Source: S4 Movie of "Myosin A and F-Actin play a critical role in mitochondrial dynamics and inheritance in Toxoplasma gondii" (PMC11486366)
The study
The authors ask whether the motor protein Myosin A and actin have a part in the shape of the single mitochondrion of the parasite Toxoplasma gondii and in how it is passed on when a parasite divides into two daughters inside its host cell. They compare parasites without Myosin A with parasites in which it has been put back.

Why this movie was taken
It follows the mitochondrion in living Myosin A knockout parasites growing in human foreskin fibroblasts; a companion movie shows the complemented parasites. The parasites carry HSP60-TdTomato, a red fluorescent protein sent to the mitochondrion, presumably the magenta here; the grey is presumably a transmitted-light image. Single panel, 63X oil lens, 37°C. Imaging began about 30 min after infection, one frame every 10 min, 13 z-planes per time point. The printed clock goes from 00:00:00 to 00:09:00; with 55 frames it most likely reads days:hours:minutes, so about 9 h (the text says 8 h). No scale bar is visible.

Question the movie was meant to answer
What happens to the shape, position and number of mitochondria over time in parasites without Myosin A, and when?

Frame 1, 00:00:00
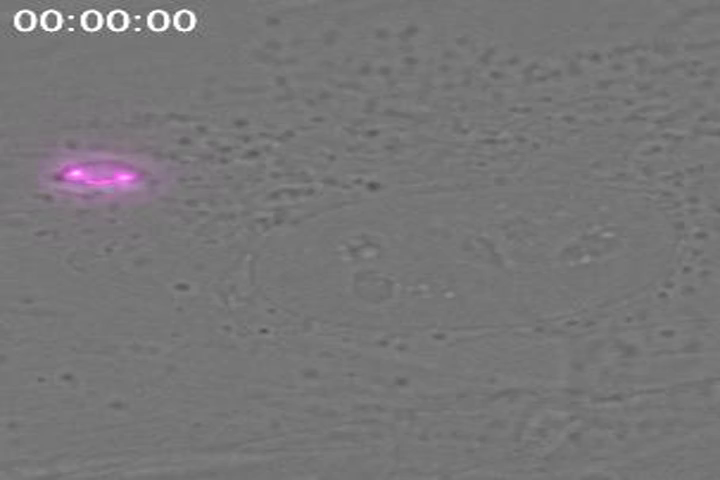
A single Toxoplasma gondii parasite sits in the cytoplasm of a human fibroblast, some distance from the host nucleus, the large oval with nucleoli inside it. The parasite presumably lies in its own vacuole, though that membrane is not resolved. HSP60-TdTomato reports the parasite's one mitochondrion. In normal intracellular parasites this organelle is known to form an open lasso around the cell periphery, tethered to the inner membrane complex, the flattened sacs beneath the plasma membrane. It retracts into more compact shapes when parasites are outside a host cell. Parasites divide by endodyogeny, building two daughters inside the mother; the mitochondrion branches and enters them late, so each inherits one. Myosin A is best known for driving gliding and invasion with actin from the space between plasma membrane and inner membrane complex. The experiment asks whether its loss also disturbs mitochondrial shape or inheritance.

About 30 min after infection, this knockout parasite has an extended mitochondrion: two bright masses near the ends of the slender cell are joined by a thin strand along one side. A fainter signal along the other side may close a lasso, but out-of-focus glow leaves that uncertain. No daughters or second mitochondrion are visible, so the parasite is probably still before division.

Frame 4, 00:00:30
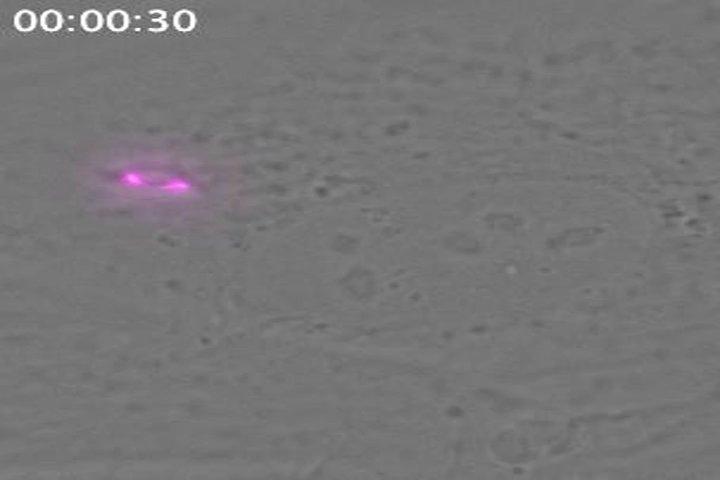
The parasite moves toward the host nucleus, most of the shift coming in the last 10 minutes. It covers a bit more than half its own length while the nucleoli barely move, so stage drift does not explain it. The host is probably carrying the young vacuole: in other work, Toxoplasma vacuoles associate with host microtubules and settle near the nucleus. Gliding is less likely inside a vacuole, especially without Myosin A, though the frames cannot identify the motor.

The mitochondrion keeps its two-ended arrangement throughout. HSP60-TdTomato still marks two masses, slightly closer together, while the strand between them has dimmed since the first 10 minutes, leaving a faint outline that may still be a loop. The organelle could be gathering matrix toward its ends, but the parasite has also tilted and focus has softened, so thinning or breakage cannot be claimed. Its two masses are most simply parts of one mitochondrion, and no daughters are visible.

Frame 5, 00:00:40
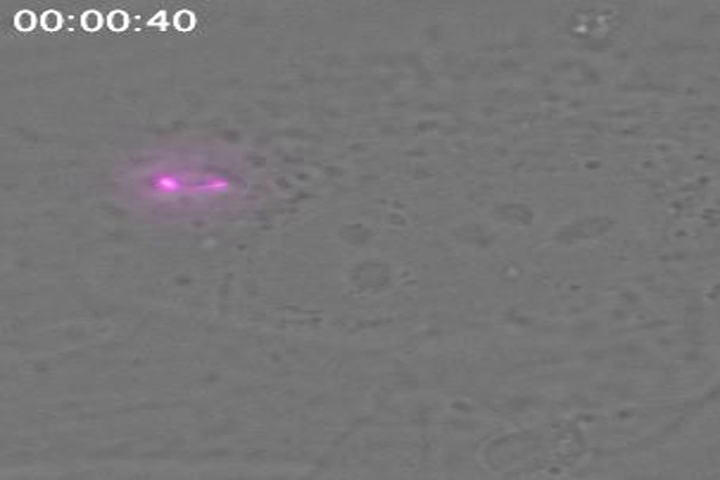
The mitochondrion is still one connected organelle. A continuous HSP60-TdTomato strand again links the two masses along one side of the parasite, so the dimming seen earlier was most likely tilt or focus rather than breakage. A fainter arc along the opposite side leaves a narrow dark gap, which fits a flattened loop seen partly edge-on, though closure remains unproven. The mass toward the host nucleus is now thinner and tapered, while the far one is rounder and brighter. Matrix could be shifting between the ends, but a small roll of the parasite would look the same.

The parasite keeps moving toward the host nucleus. The nucleoli shift the same way by only about a third as much, so part of the displacement is host or stage drift and the rest is real approach. Continued transport of the vacuole by the host remains the likeliest cause. No daughters or second mitochondrion are visible.

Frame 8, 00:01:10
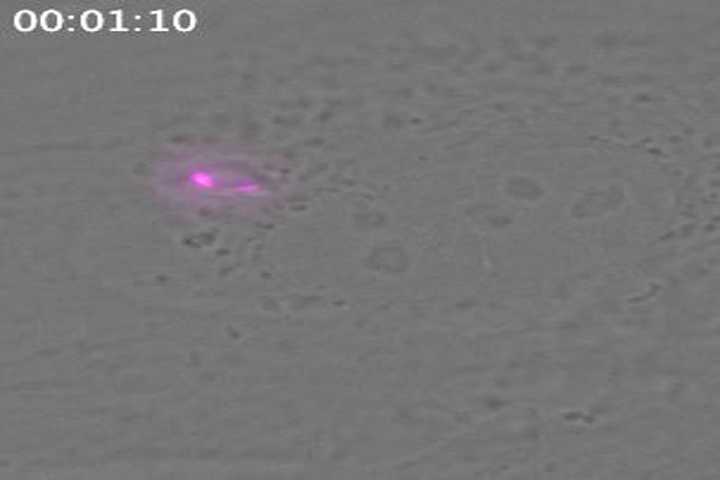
The host cell appears to carry the parasite in bursts. Measured against the nucleoli, the parasite stalls or slips back slightly for about 20 minutes, then advances in the last 10 minutes by more than half the spacing between its two mitochondrial masses. The nucleoli shift far less. Stop-and-go motion suits motor-driven transport of the vacuole along host microtubules better than steady drift, so the "continued" approach in my last note should be read as intermittent.

The mitochondrion stays a single two-ended organelle, but its outline fluctuates. The HSP60-TdTomato masses first draw closer and look more compact, then the nucleus-facing one becomes a thin streak along one side of the parasite again, much as at 00:00:40. This reversal argues against progressive collapse or a lasting transfer of matrix. The parasite has also tilted, so a roll of the cell probably explains much of it. The link between the masses is faint, but its fading does not show a break. No daughters are visible.

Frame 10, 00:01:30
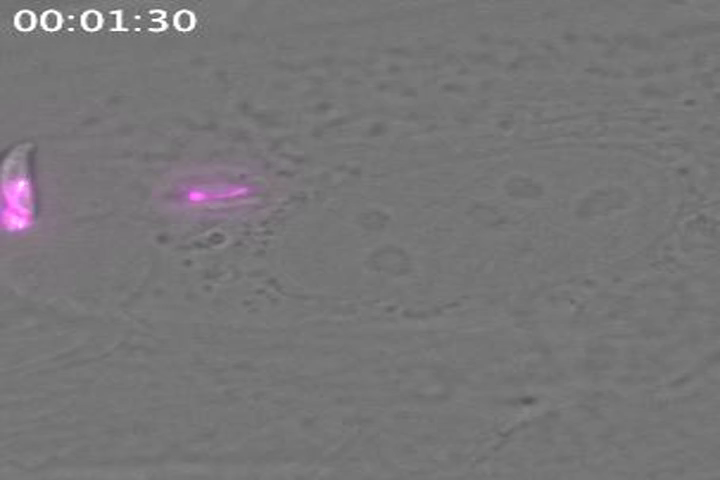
A second parasite has arrived, and its mitochondrion is packed very differently. It was absent 10 minutes earlier, and its crescent body stands out in sharp relief while the tracked parasite barely shows an outline. It is therefore probably extracellular, resting on the monolayer. It most likely drifted in with the medium, since Myosin A loss severely impairs gliding. HSP60-TdTomato fills its broader half and leaves the tapered end empty. Compactness fits the retracted mitochondria of extracellular parasites, about two thirds of which lose the lasso on release in other work (PMC5311943). Which end the bundle occupies is less telling: in that study the tail of half-retracted mitochondria mostly pointed toward the basal end, and apical and basal ends cannot be confirmed here. The body is also cut off by the field edge, so its exact shape is uncertain.

The tracked parasite's mitochondrion stays extended. Its two masses are joined by a clear strand after 10 minutes, and then the nucleus-facing one thins again into a continuous tapering line. A fainter parallel line on the opposite side supports a flattened loop, though closure is still unproven. Against the steady nucleoli, the parasite tilts and slips back slightly, so transport has paused again. No daughters are visible.

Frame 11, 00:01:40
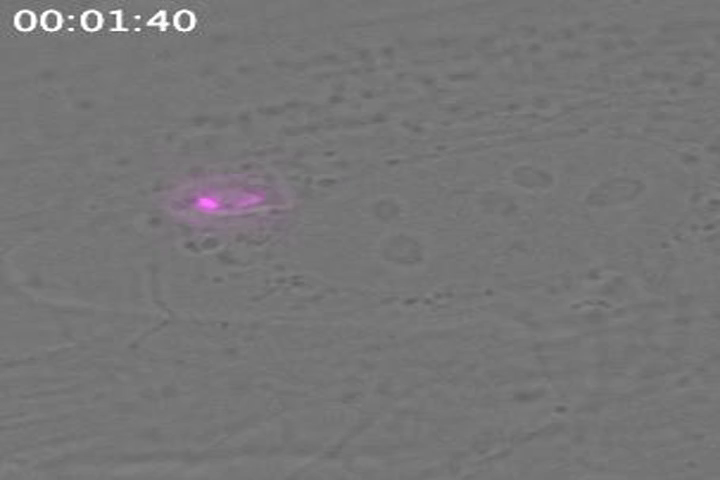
The second parasite is gone after one time point, which supports the reading that it was extracellular and never invaded or anchored firmly. Field drift would have carried it further into view, since the host nucleoli shift away from that edge. It was probably swept off by the medium, though gliding away isn't excluded, and its compact mitochondrion says nothing about the intracellular one.

The tracked parasite moves sideways relative to the nucleoli by nearly half the spacing between its mitochondrial masses, without getting closer to the nucleus. The host is probably shifting the vacuole within its cytoplasm, with net approach still paused.

In its mitochondrion, HSP60-TdTomato stays concentrated in the mass far from the nucleus, while the nucleus-facing one looks broader and dimmer. The direct strand has faded, but a pale line along the opposite side spans both. This could be the loop's other arm, brought into view by a roll, or just the parasite's refractile edge. Neither breakage nor daughters can be claimed.

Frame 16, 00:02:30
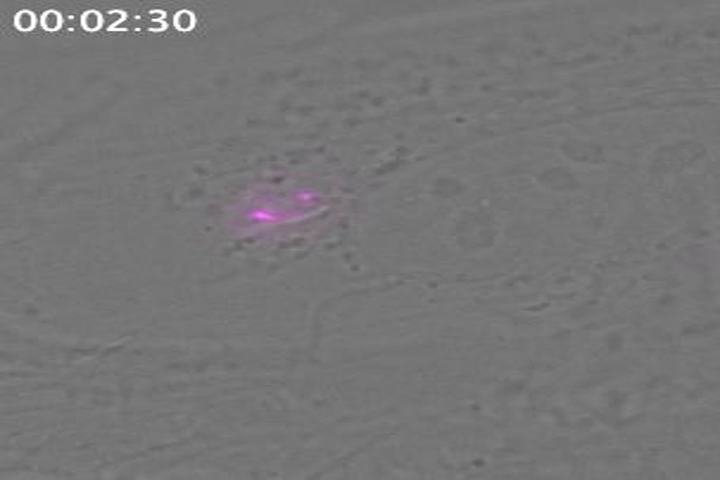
The vacuole has probably docked beside the host nucleus. The parasite's near tip lies just outside the nuclear outline, and over 50 minutes parasite and nucleoli shift together, with only brief slips between them and no net approach. Most of this motion is therefore host movement or stage drift, though the parasite also tilts more than the nucleus. Dark host granules crowd around the parasite. They may be organelles gathered near the nucleus or recruited to the vacuole, but transmitted light cannot identify them.

The mitochondrion still has no settled new shape. HSP60-TdTomato is concentrated in the far mass, while the nucleus-facing mass brightens, fades and returns. At the end the far mass extends as a streak along one side, with the other spot across from it, consistent with a loop seen obliquely. The pale line often lacks matching HSP60-TdTomato signal, so it is more likely the parasite's edge than the loop arm I suggested. No daughters are visible.

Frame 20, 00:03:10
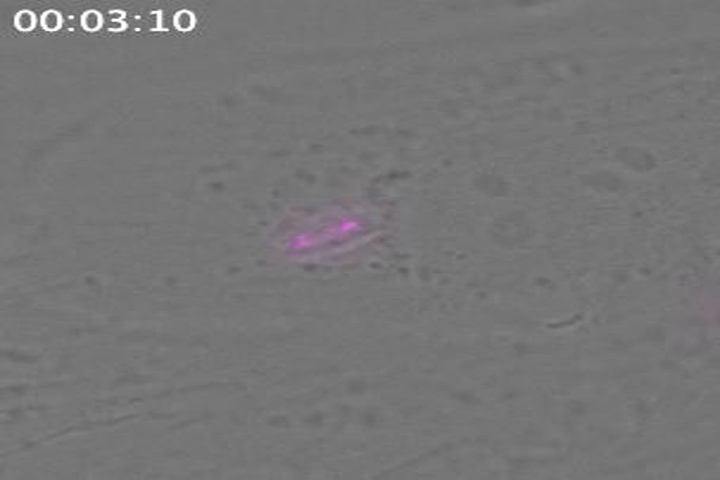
The host appears to be sliding the vacuole around the side of its nucleus rather than drawing it closer. Relative to the nucleoli, the parasite moves sideways by about half the spacing between its mitochondrial masses over the first 30 minutes, then stops, with no net approach. "Docked" therefore holds only for distance from the nucleus. Dark granules look less crowded around the parasite, which weakens the idea of stable recruitment, although focus has also softened.

The mitochondrion remains extended and two-ended about three hours into the recording. HSP60-TdTomato brightness swaps between ends: the nucleus-facing mass dominates, the two nearly even out, and then it dominates again. This reversal makes rolling or focus likelier than lasting matrix transfer toward the far end. A faint bridge between the masses at the end is consistent with one continuous organelle, while the pale line beside it stays separate, as expected of the parasite's edge. No daughters are visible.

A blurred HSP60-TdTomato signal beyond the nucleus probably marks another parasite.

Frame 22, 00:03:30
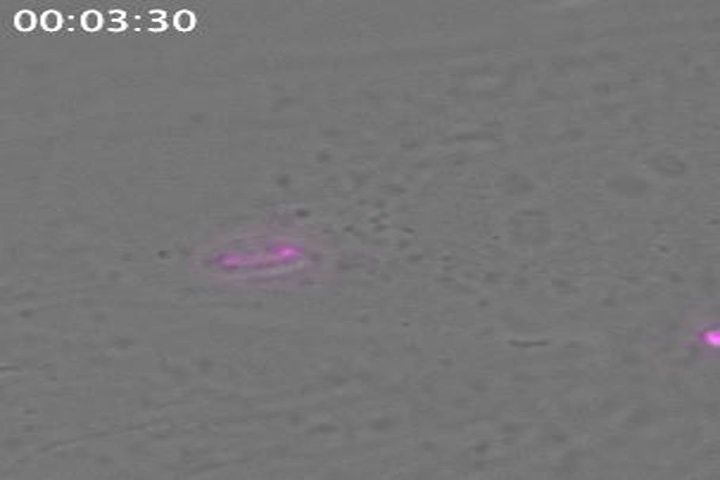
The parasite is leaving the host nucleus, so my "docked" reading was wrong: the perinuclear stop was temporary. Its distance from the nucleoli grows by roughly 0.8 of the spacing between its mitochondrial masses in each 10 minutes. The nucleoli shift the opposite way by much less, so drift cannot account for the retreat. The host is probably pulling the vacuole outward, perhaps because microtubule motors of opposite direction compete for it, though neither motor nor track is visible. Most of the dark granules stay near the nucleus, now between it and the parasite, which suggests that they are host organelles rather than vacuole partners.

The mitochondrion survives this move as one extended organelle. The bridge is patchy at first, then HSP60-TdTomato forms a continuous strand between the masses, again arguing against breakage. No daughters are visible.

Beyond the nucleus, a compact, bright HSP60-TdTomato signal comes into view and lasts two time points, supporting another parasite there; whether it is inside a host cell is unclear.

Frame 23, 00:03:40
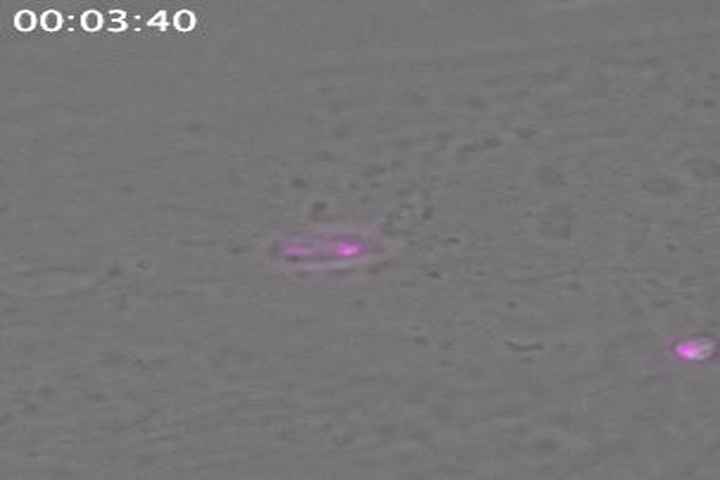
The vacuole has turned back toward the host nucleus. The parasite closes on the nucleoli by roughly half the spacing between its mitochondrial masses, while the nucleoli move the same way by about as much, so host movement explains only part of its shift. The outward pull was therefore another short run, and repeated reversals fit opposing motors, or a shifting host cytoplasm, better than a committed exit. The nearest dark granules move less than the parasite, again suggesting they are not attached to the vacuole.

The mitochondrion remains extended and two-ended. HSP60-TdTomato is brightest in the nucleus-facing mass, with the other now a thin streak; the strand between them has dimmed again, and the parasite has rotated slightly, so breakage cannot be claimed. No daughters are visible.

The other parasite is now almost fully in view as a short, refractile body with HSP60-TdTomato packed toward one end. It moves against the nucleoli, so it is probably extracellular with a retracted mitochondrion, although an upright parasite could look similarly compact.

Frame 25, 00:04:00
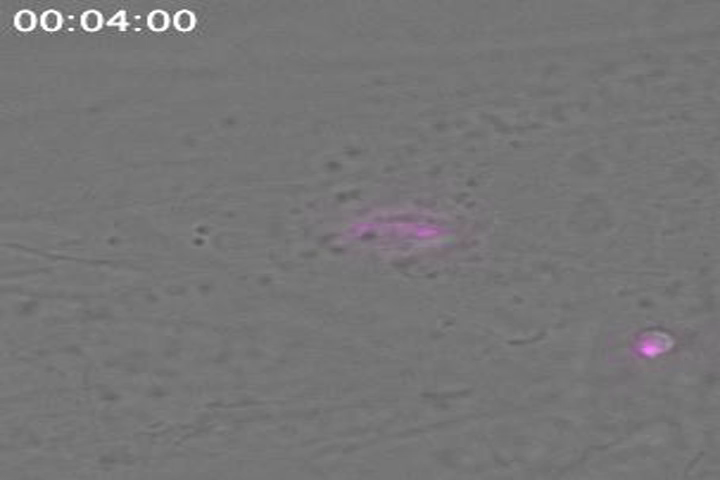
The host carries the vacuole toward its nucleus in another burst. For the first 10 minutes the parasite barely moves while the nucleoli shift away, slightly widening the gap. It then closes in by about one mitochondrial mass spacing in 10 minutes. The neighbouring dark granules shift about as far as the nucleoli and the parasite slides past them, so cytoplasmic flow alone doesn't explain the run, which favours motor-driven transport. A curved thread nearby stays almost still, so the nucleus's own shift is more likely host movement than stage drift.

The mitochondrion stays extended. HSP60-TdTomato dims but becomes more even, with a patchy, nearly continuous strand between the two ends, again fitting one organelle. Softer focus probably explains the dimming. No daughters are visible.

The other parasite keeps moving opposite to the nucleus and looks rounder, with HSP60-TdTomato still packed at one side. Less than half a normal body length in 20 minutes is far slower than typical gliding, so it is probably loosely attached and drifting or rolling.

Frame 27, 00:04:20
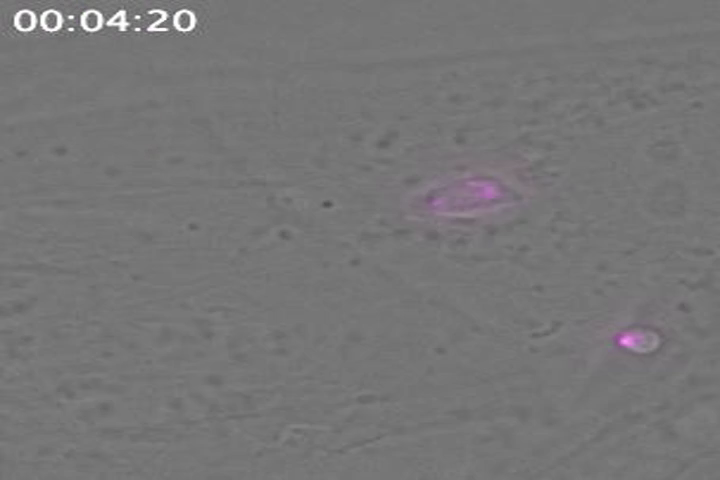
The host nucleus and the vacuole now travel together, so the last approach has stalled. Over 20 minutes both move about one mitochondrial mass spacing in the same direction, and the gap to the nucleoli stays level, then widens slightly. The parasite also slips sideways by about a quarter of that spacing. Host movement probably explains most of the displacement. The curved thread shifts in the last 10 minutes too, so it is a poorer fixed reference than I assumed.

After a continuous strand at 10 minutes, HSP60-TdTomato outlines a more open shape around a dimmer interior, with the nucleus-facing mass broadened. This is the clearest hint yet of a lasso seen more face-on, though one side stays faint. The parasite looks wider and its masses closer, which fits a roll; growth before division is possible, but no daughters are visible.

The other parasite's HSP60-TdTomato-rich end swings outward, away from the nucleus, and its outline lengthens, supporting loose attachment and rolling, with its mitochondrion still compact.

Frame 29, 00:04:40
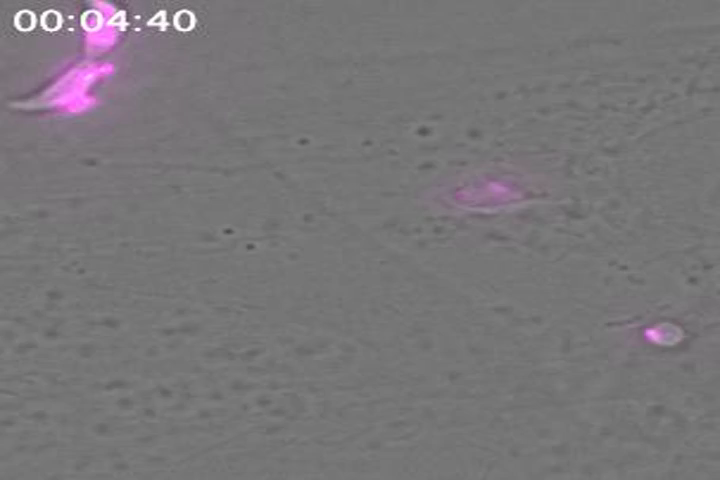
At least two more parasites have arrived on the side away from the host nucleus, absent 10 minutes earlier. Their sudden appearance and strong relief suggest an extracellular clump carried in by the medium. In the one mostly in view, HSP60-TdTomato fills the broad part of the body with an irregular mass and leaves the tapered tip empty, much like the earlier visitor. The second is cut off by the field edge, so neither shape should be read as a division stage.

The host nucleus pulls ahead of the vacuole. In the first 10 minutes its nucleoli travel to the edge of the field, more than twice as far as the tracked parasite, so the gap widens by roughly a quarter of a body length; then they pass out of view. The tracked parasite and the rounded one make only a small, similar shift, which suggests shared drift rather than vacuole transport.

The tracked mitochondrion first shows a bright strand along one side, then a dim, blurred patch with one stronger focus. The open outline does not persist, so it remains only a hint of a lasso; softer focus could mimic compaction. No daughters are visible.

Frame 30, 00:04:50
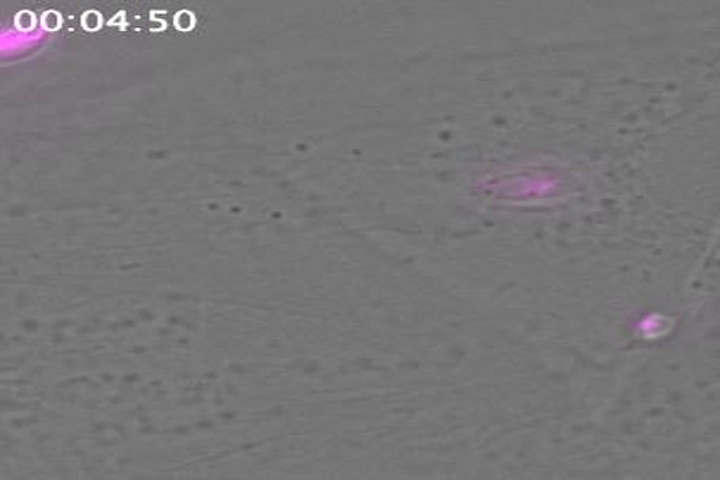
The host is moving the vacuole again, toward its nucleus, whose nucleoli have left the field but whose smooth near edge can still be made out. The parasite advances by a little under half its length in 10 minutes, while that edge shifts much less, so the gap ahead of the leading tip narrows modestly. Two dark granules beside the parasite go the same way about two-thirds as far, while granules farther behind barely move and the rounded parasite edges in the opposite direction. Stage drift can't produce that pattern. Local cytoplasmic flow probably explains most of the shift, with some extra vacuole transport.

The mitochondrion is extended again: HSP60-TdTomato forms a bright mass in the leading half and a thin tail running back along the slender body. The blurred patch 10 minutes ago was therefore most likely focus or tilt, not lasting compaction. Loop closure is unresolved, and no daughters are visible.

The clump has largely left, with only one smooth, HSP60-TdTomato-rich end at the field edge, which supports loose extracellular parasites. The rounded parasite keeps its compact, one-sided mitochondrial signal.

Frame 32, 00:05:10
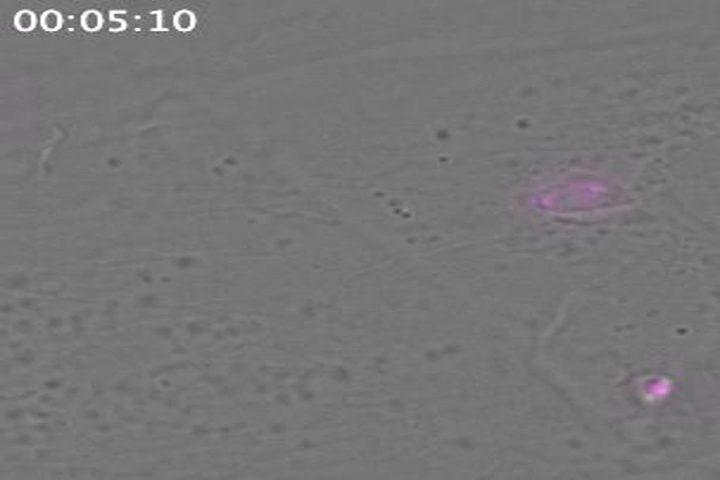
The host keeps carrying the vacuole toward its nucleus at a fairly even pace: the parasite advances a little under half its length over 20 minutes. One dark granule beside it barely moves and another goes about half as far, so neither stage drift nor uniform cytoplasmic flow explains the run. The near edge of the nucleus stays almost in place, and the gap to the parasite's leading tip shrinks from roughly half a body length to probably less than a quarter. This is real approach and strengthens the case for vacuole transport over my earlier emphasis on local flow, although the nuclear edge is faint at the end.

The mitochondrion first looks like a single band along the parasite. Its HSP60-TdTomato signal then dims and spreads into two end masses, with fainter lines around a darker interior. This second open view makes a lasso seen obliquely more plausible, but a roll probably exposed it and closure remains unproven. No daughters are visible.

The rounded parasite drifts outward, then shifts away from the tracked one while its HSP60-TdTomato-rich side swings across the body, again suggesting rolling under loose attachment. The clump's last bright member has gone.

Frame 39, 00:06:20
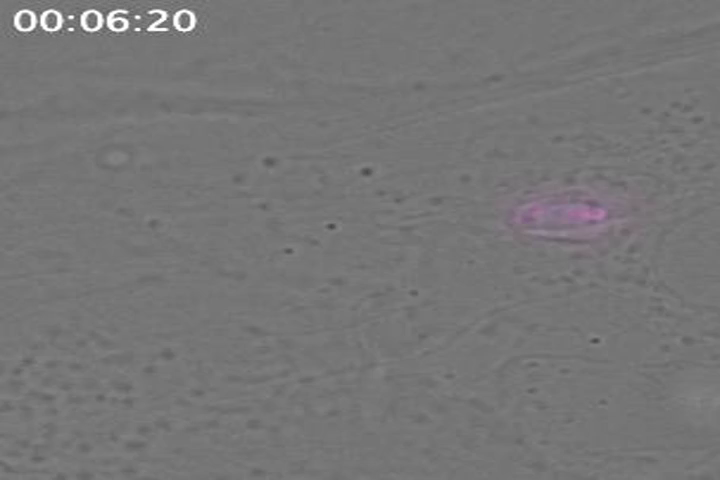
The vacuole's directed run has ended, and over 70 minutes the parasite only wanders, finishing less than a quarter of its length from where it began. It has stopped beside the host nucleus: the nucleoli are outside the field, but at the end the nuclear edge lies only about a third of a body length beyond the parasite's near tip. One nearby dark granule, if it is the same one throughout, swings away and partly returns, so the surrounding host cytoplasm is still moving. The vacuole is probably held near the nucleus or poised between opposing motors.

The mitochondrion repeatedly shows HSP60-TdTomato lines around a darker interior for the first 30 minutes. It then looks like a compact patch, and reopens into two end masses joined by faint parallel lines. Recurrence makes the lasso more convincing, and the reopening argues against lasting collapse. The parasite looks broader, with a pale unlabelled crescent along one side that may be cytoplasm or vacuole space. That could be growth before division or just a roll; no daughters or second mitochondrion are resolved.

The rounded parasite drifts steadily out of the field within about 40 minutes, its mitochondrial signal still compact, again consistent with loose attachment.

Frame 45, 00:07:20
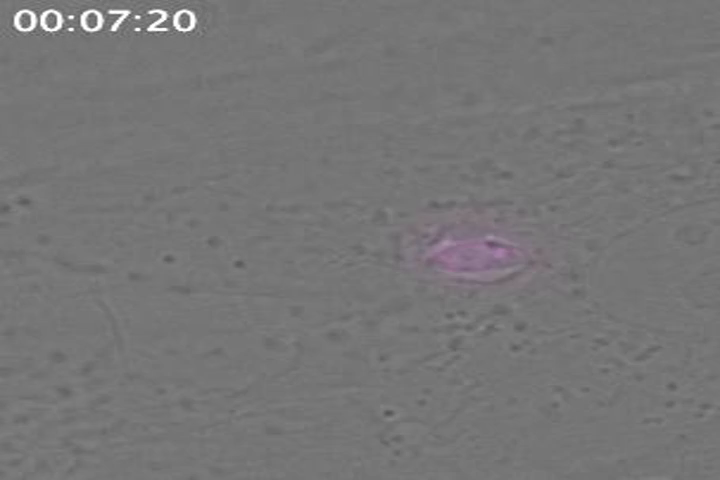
The vacuole drifts away from the host nucleus, whose nucleoli are back in view. The parasite is displaced by about its own length over the hour while the nuclear edge goes the same way by about two-thirds as far, so the gap at the near tip doubles to roughly 0.7 of a body length. A host granule below it goes about twice as far as the parasite in that direction. The vacuole therefore moves at a pace between nucleus and granule, which fits passive carriage by moving cytoplasm, with any hold near the nucleus only loose.

The pale, weakly labelled crescent widens and grows angular over about 50 minutes, then narrows as HSP60-TdTomato spreads across most of the body. This reversal favours a roll, probably with some change in vacuole space, although early daughter growth is still possible. The mitochondrion looks like a compact streak at first, then opens into a broad oval with a darker interior and brighter ends. It ends more diffuse, with a spot at the nucleus-facing end. This again fits an obliquely viewed lasso and argues against lasting collapse. Branching before division could also broaden it, but neither branches nor separate daughters are resolved.

